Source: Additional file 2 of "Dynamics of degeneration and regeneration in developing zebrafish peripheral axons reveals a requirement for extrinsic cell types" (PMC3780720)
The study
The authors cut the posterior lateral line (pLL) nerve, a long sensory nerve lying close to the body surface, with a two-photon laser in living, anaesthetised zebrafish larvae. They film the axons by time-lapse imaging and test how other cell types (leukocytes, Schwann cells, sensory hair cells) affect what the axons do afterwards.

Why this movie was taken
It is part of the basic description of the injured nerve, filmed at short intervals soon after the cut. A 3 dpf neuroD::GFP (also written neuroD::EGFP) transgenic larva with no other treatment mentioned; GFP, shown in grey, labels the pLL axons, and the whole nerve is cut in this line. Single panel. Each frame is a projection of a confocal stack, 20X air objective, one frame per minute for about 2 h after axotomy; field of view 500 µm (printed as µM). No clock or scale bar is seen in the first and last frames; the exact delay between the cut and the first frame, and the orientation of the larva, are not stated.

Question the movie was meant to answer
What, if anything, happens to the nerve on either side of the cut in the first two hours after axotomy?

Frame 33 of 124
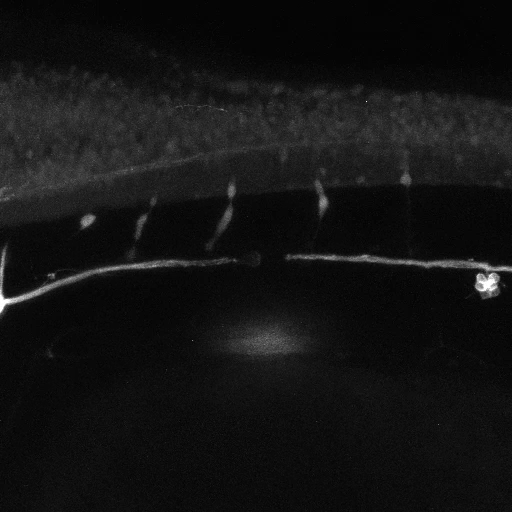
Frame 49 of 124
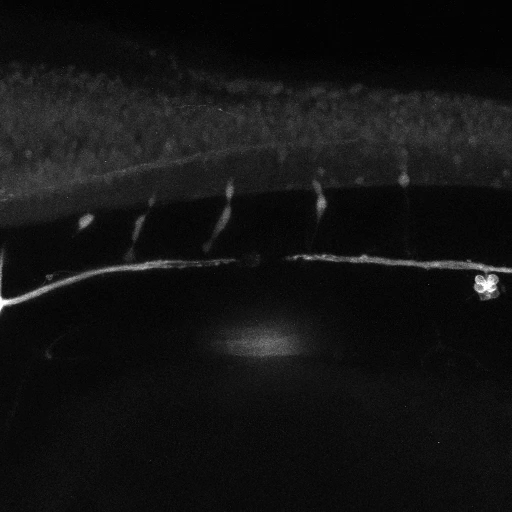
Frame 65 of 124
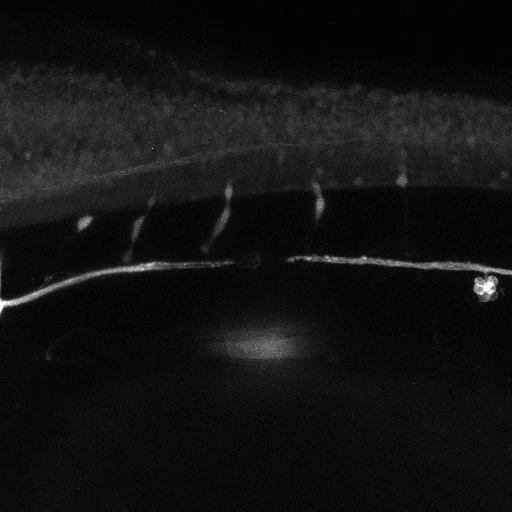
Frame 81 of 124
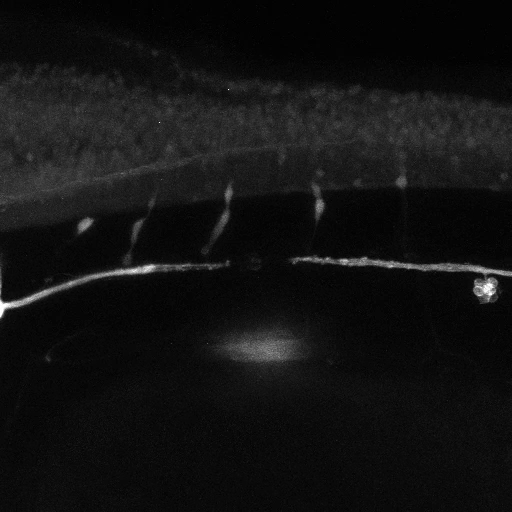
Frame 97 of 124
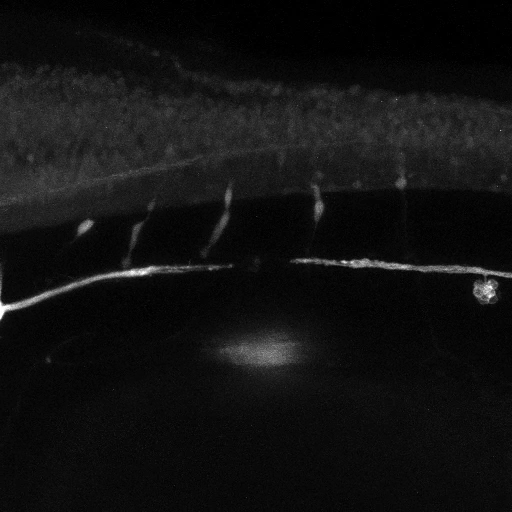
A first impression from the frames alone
GFP-filled axon material withdraws away from the cut inside both stumps while the outer tips stay almost still. Seen: from about frame 33 to 80 the thick proximal part draws back toward the presumed ganglion and brightens. From about frame 49 to 123 a distal swelling travels toward the neuromast at roughly 0.6 µm per minute. Thin strands remain between each thick region and its tip. Inference: the directions are opposite with respect to the cell bodies, so neither one-way axonal transport nor loss of the soma alone explains both. Some axons may retract deep while neighbours hold the tip, or cytoplasm may be expelled from a damaged zone. The tip position would then underestimate how far the injury spreads.

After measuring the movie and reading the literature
Cut nerve pulls back deeper than its tips
In one fish larva filmed for two hours after a sensory nerve was cut, bright axon material moved away from the wound inside both stumps and piled up tens of micrometres behind the visible tips; why it does so was not tested.

The test that would settle the cause, single axons in a second colour with a membrane marker, is not available here. What follows is one nerve in one larva.

After a cut, axons commonly lose their ends on both sides, including the side joined to the cell body. The first reader saw bright material withdrawing from inside each stump of this lateral line nerve while the tips stayed near the wound. The movement is real. With frames aligned to the dorsal root ganglia, 13 of 20 near-cut blocks shift away from the cut, none toward it, and 8 of 8 far blocks stay at zero. Six of ten hand-chosen inner paths, plus the proximal tip, clearly beat a mirrored control; the main distal feature travels about 50 µm at 0.62 µm/min in frames 42-120. Saturation is negligible and the swellings survive the odd last frame.

The two sides are not equal. The distal material keeps moving. The proximal material moves until about frame 50; afterwards its centre is fixed and it only brightens, and a faint proximal ridge even drifts back. Arrival of material from the cell body could contribute. The tips withdraw early and the distal one creeps on.

The reader argued that opposite directions defy simple causes. The source paper already names one: dying back of both ends, in this very movie. What the passages I read leave out is the internal layout. Axons retreating to different depths fits best: a single cut axon ends in compact bulbs on both sides, and one of two supplementary fish shows a thin fibre running about 250 µm beyond a thick blunt end, though it may be a branch. Against it, the strands do not dim as swellings grow.

Among three other movies showing a cut, swollen ends appear in three and a distal end moving away in two (the latter by eye); sustained proximal withdrawal appears in none.

The serious rival is axoplasm leaving a standing membrane tube. In mouse spinal axons, cytosolic GFP retreated about 80 µm on both sides within an hour while membrane tips moved about 8 µm. Cytosolic GFP alone cannot decide.

One practical point: near one hour the outer tips are about 59 µm apart and the thick parts about 152 µm, the latter threshold-dependent and smaller later. The paper's 150 µm is closer to the inner value; how the authors measured it is unknown. This is a measurable refinement of a known process, of modest interest.

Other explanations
(1) Axoplasm and soluble GFP withdraw while the membrane tube stays near the cut (about 25%). For: measured in mouse spinal axons (PMC7677840) at similar distance and time. Against: strands keep their signal after about frame 10; a GFP-empty tube would be invisible, so it is not excluded.

(2) Cargo or cytoplasm arriving from the intact side and piling up (about 12% as main cause; likely contributes to late proximal brightening). For: summed signal relative to far nerve rises (P 98 to 148, D 114 to 151), and the proximal pile is stationary after about frame 50. Against: moving ridges run opposite to arriving cargo; projection method unknown and focus shifts, so mass balance is weak.

(3) Elastic recoil or bundle folding (about 4%). Against: slow movement for over an hour beside static features.

(4) Drift, focus or saturation (about 3%). Against: DRG registration, 8 of 8 far blocks at zero, negligible saturation, swellings kept in frame 124. Focus does affect brightness.

(5) GFP debris or a labelled cell carried along (about 1%): features stay within the nerve line; not tested.

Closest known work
PMC3780720 (source, opened): same movie, dying back of both ends already reported.

PMC7677840 (opened), nearest outside paper: mouse spinal axons; cytosolic-GFP tips retracted about 85 µm proximally and 82 µm distally by 30-60 min, membrane-GFP tips only about 8-9 µm. Same: both stumps, tens of micrometres, visible tip depends on what is labelled, wide spread between axons. Different: mammalian CNS, individual axons, two markers.

What is left as new: only the layout and timing in one fish sensory nerve, i.e. inner material moving behind persistent tips for up to about two hours on the distal side.

PMC7957880 (opened): review; no AAD passage returned. Not opened, abstract or opening only: PMC5109185 (calpain, AAD on both sides of optic nerve crush), PMC4214607 and PMC4457030 (pLL injury; may hold retraction data). Kerschensteiner 2005, cited by PMC7677840 as the first AAD description, not read.

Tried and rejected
Drift and saturation rejected as explanations of the motion; focus change not rejected for brightness. The simple peak follower jumped between features and was replaced. Three of ten hand-seeded tracks did not clearly beat the mirrored control and are not used. Mass balance inconclusive. Threshold edges too noisy for a firm inner gap. S4 and S6 do not show the cut. The reader's inference that known mechanisms cannot explain opposite directions was rejected: two-sided acute axonal degeneration is known and is the paper's own explanation.

